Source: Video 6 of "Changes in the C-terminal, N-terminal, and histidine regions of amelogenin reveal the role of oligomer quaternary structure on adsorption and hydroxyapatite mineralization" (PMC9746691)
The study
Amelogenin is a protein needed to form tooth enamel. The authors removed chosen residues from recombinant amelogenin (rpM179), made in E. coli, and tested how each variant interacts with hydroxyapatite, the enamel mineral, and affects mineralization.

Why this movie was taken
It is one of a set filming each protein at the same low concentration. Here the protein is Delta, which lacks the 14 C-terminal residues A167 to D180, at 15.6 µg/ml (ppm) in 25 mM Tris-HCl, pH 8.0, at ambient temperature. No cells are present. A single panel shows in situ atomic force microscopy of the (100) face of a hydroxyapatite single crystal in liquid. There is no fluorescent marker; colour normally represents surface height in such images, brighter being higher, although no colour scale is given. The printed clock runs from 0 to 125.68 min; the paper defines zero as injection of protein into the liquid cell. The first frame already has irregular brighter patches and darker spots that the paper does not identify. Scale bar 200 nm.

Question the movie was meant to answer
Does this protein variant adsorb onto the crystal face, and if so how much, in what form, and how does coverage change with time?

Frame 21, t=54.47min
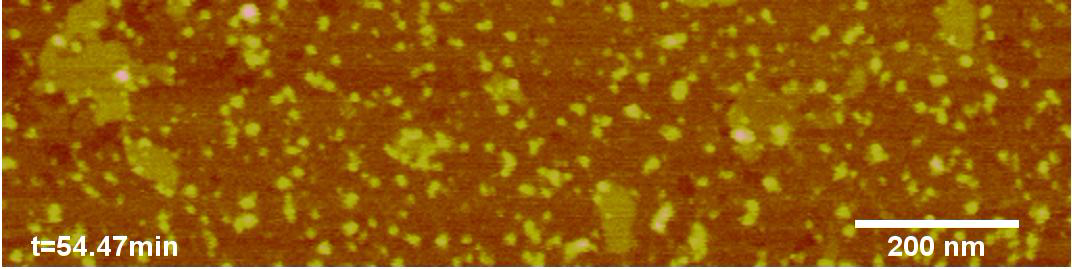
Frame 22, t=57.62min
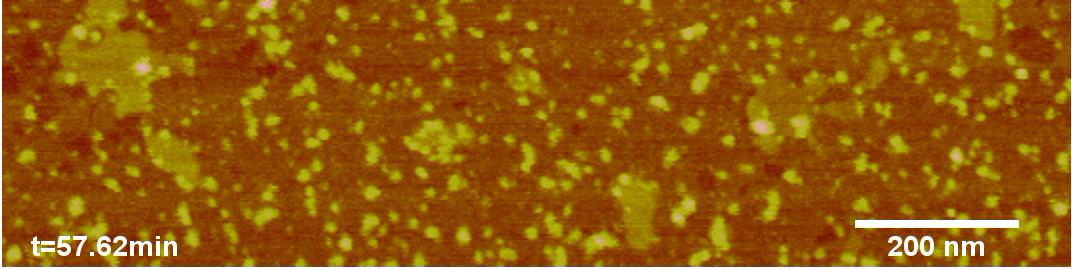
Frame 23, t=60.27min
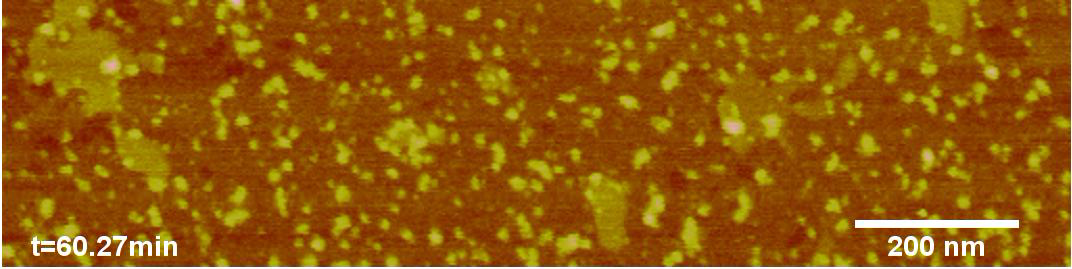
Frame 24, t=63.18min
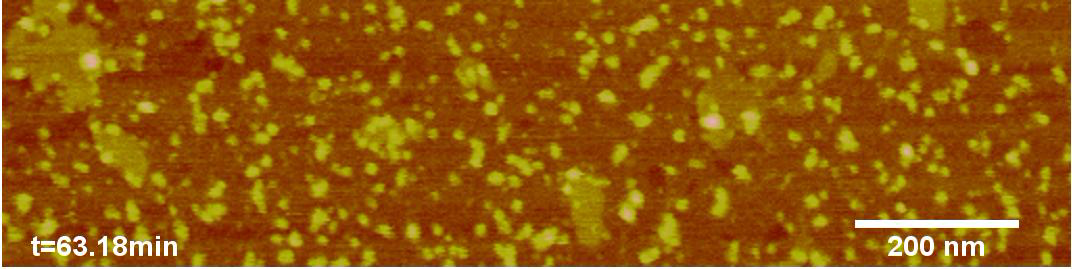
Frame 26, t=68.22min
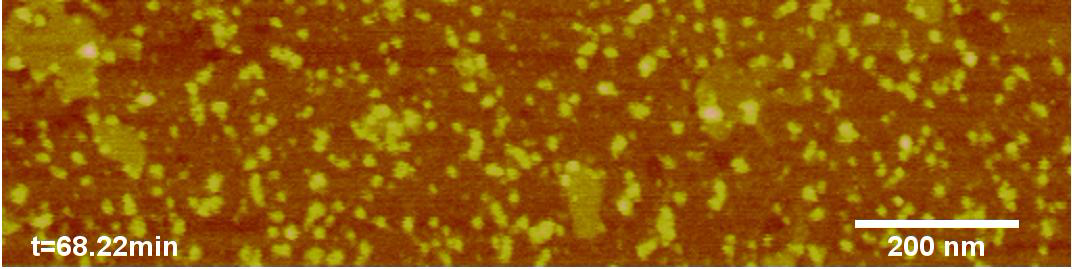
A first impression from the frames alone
Binding stalls while bare terrace remains. Seen: particles accumulate quickly in the first hour, then change little after about 90 min, although bare terrace persists and bound units rarely move or leave. Inference: if release is truly slow, simple equilibrium is an awkward explanation, and depletion of free protein, limited strong sites or long-range repulsion between charged units become more likely. The summary reports denser coverage at higher concentration, so terrace is probably not wholly unable to bind.

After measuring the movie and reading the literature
Enamel protein stops landing and barely lets go
In one movie, particles of shortened enamel protein gather on a crystal of tooth mineral for about 80 minutes and then almost stop arriving while bare surface remains, and only 4 of 231 followed particles left visibly bare spots, so ordinary exchange with the solution is an unlikely, though not excluded, reason for the plateau.

The deciding experiments, fresh protein at the plateau and a rinse, are not in these files, so the mechanism is untested. What can be checked is the stall and the loss of units.

Amelogenin lacking its C-terminus settles on the (100) face of hydroxyapatite as separate oligomers. In registered frames, units rise from 131 at 13 min to 251 at 54 min and 273 at 78 min, then stay at 265-302. The slope falls from 20 to 1.1±1.0 per square micrometre per minute. About two thirds of the terrace is still uncovered at 116 min. The first reader's observation holds, with two limits: coverage still creeps up by 0.12% per minute, and the count drops by 27 in the last two frames.

The curve's shape also needs care. Between 51.1 and 54.5 min, 89% of existing units widen together, by a median 32% in area. That is a change in tip or imaging, so the steep rise in coverage is partly false.

The stronger result is scarce release. Of 231 units at 68 min, four had vanished by 116 min, although the test finds about 90% of artificially deleted units. Langmuir exchange approached at the observed rate predicts about 69 losses. Among other proteins the support is mixed: rpM179 lost 13 of 365 over 141 min and SEKR 7 of 648, in weaker tests, but H8 lost 39 of 540 with poor frame correlation. I therefore limit the claim to Delta. Replacement at the same site within one scan interval cannot be excluded.

What stops arrival is open. Crowding halves the accessible area; landings per accessible area also fall, unevenly, about threefold on few events. Simple depletion is unlikely: about 400 ul was injected, and SEKR and H8 reach 65-70% at the same concentration. Spacing departs from random mainly within one unit width, giving little support to long-range repulsion. The terrace is not inert: at 125 ppm it is nearly covered by 6.35 min. Graded sites, or loss of oligomer into large Delta nanospheres, remain possible.

The paper plots the plateau (Figure 3A), calls it equilibrium coverage and fits Hill energies for rpM179 and H8. I found no discussion of release there. The nearest opened paper reports negligible loss of amelogenin from apatite powder without enzyme; irreversible, charge-limited layers are known on silica. What remains new is a per-unit release limit for Delta, a modest case of a known kind.

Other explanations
Percentages overlap because mechanisms can combine.
1) Dynamic equilibrium, the paper's label (about 17%). For: final coverage differs with concentration and protein; H8 site turnover not excluded. Against: 4 visible losses against about 69 predicted. Needs exchange confined to the same strong sites.
2) Bulk depletion by adsorption (about 8%). Against: about 400 ul injected, about 6 ug; a monolayer on a 9.9 mm disc is a few tenths of a ug (estimate); SEKR and H8 at the same concentration reach 65-70%. Loss of adsorbable oligomer into 470 nm Delta nanospheres is open, though H2 (430 nm) reaches about 84%.
3) Limited or graded strong sites (about 20%). For: falling landing rate per free area. Against absolute site limits: Delta 125 ppm nearly covers the face by 6.35 min.
4) Long-range repulsion as main cause (about 10%). Pair correlation is low mainly at 10-15 nm (0.54-0.73), about one unit width, and scattered around 1 beyond, with isolated dips at 25-30 nm (0.73, z -2.9 at 91 min); mean nearest-neighbour distance is about 1 nm above hard-core random. Weak, not zero.
5) Tip or display artefact. Explains the coverage jump at 51-54 min; does not explain persistence, and would not by itself give level counts.

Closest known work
Nearest opened: PMC4109566 (passages): amelogenin rh174 on HAP powder; loss without enzyme during shaken incubation described as negligible beside digested samples. Same: very slow release from apatite. Differs: bulk assay, full-length human protein, no single-particle kinetics or plateau.
PMC8124256 (passages opened): myoglobin on silica has an irreversibly bound fraction; its maximum is lower in low salt, attributed to electrostatic interactions and compared with random sequential adsorption. Different protein and surface; rinsing was done.
PMC9746691 (source, opened): same plateau, called equilibrium.
PMC5093736 (search result only): irreversible neutravidin adsorption toward jamming plus a quasi-reversible fraction.
Tao et al. 2015 and 2019 were not found in the open search, so earlier discussion of reversibility is unchecked. LEFT AS NEW: per-unit release limit for Delta on HAP (100) during a partial-coverage plateau.

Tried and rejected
Area coverage alone as evidence for the knee: rejected, since existing units widen together twice. Patch-to-terrace step as height standard: too noisy. First mask removed genuine early landings and was rebuilt. Exact peak matching as persistence test (67% from 89 to 126 min) confuses merging, peak jitter and loss; replaced by a raised-site test with synthetic removals. H8 persistence came out against generalising (39 of 540 gone); dense layer and poor frame correlation make it inconclusive, and it is reported as such. Long-range repulsion from spacing: no consistent signal beyond one unit width.

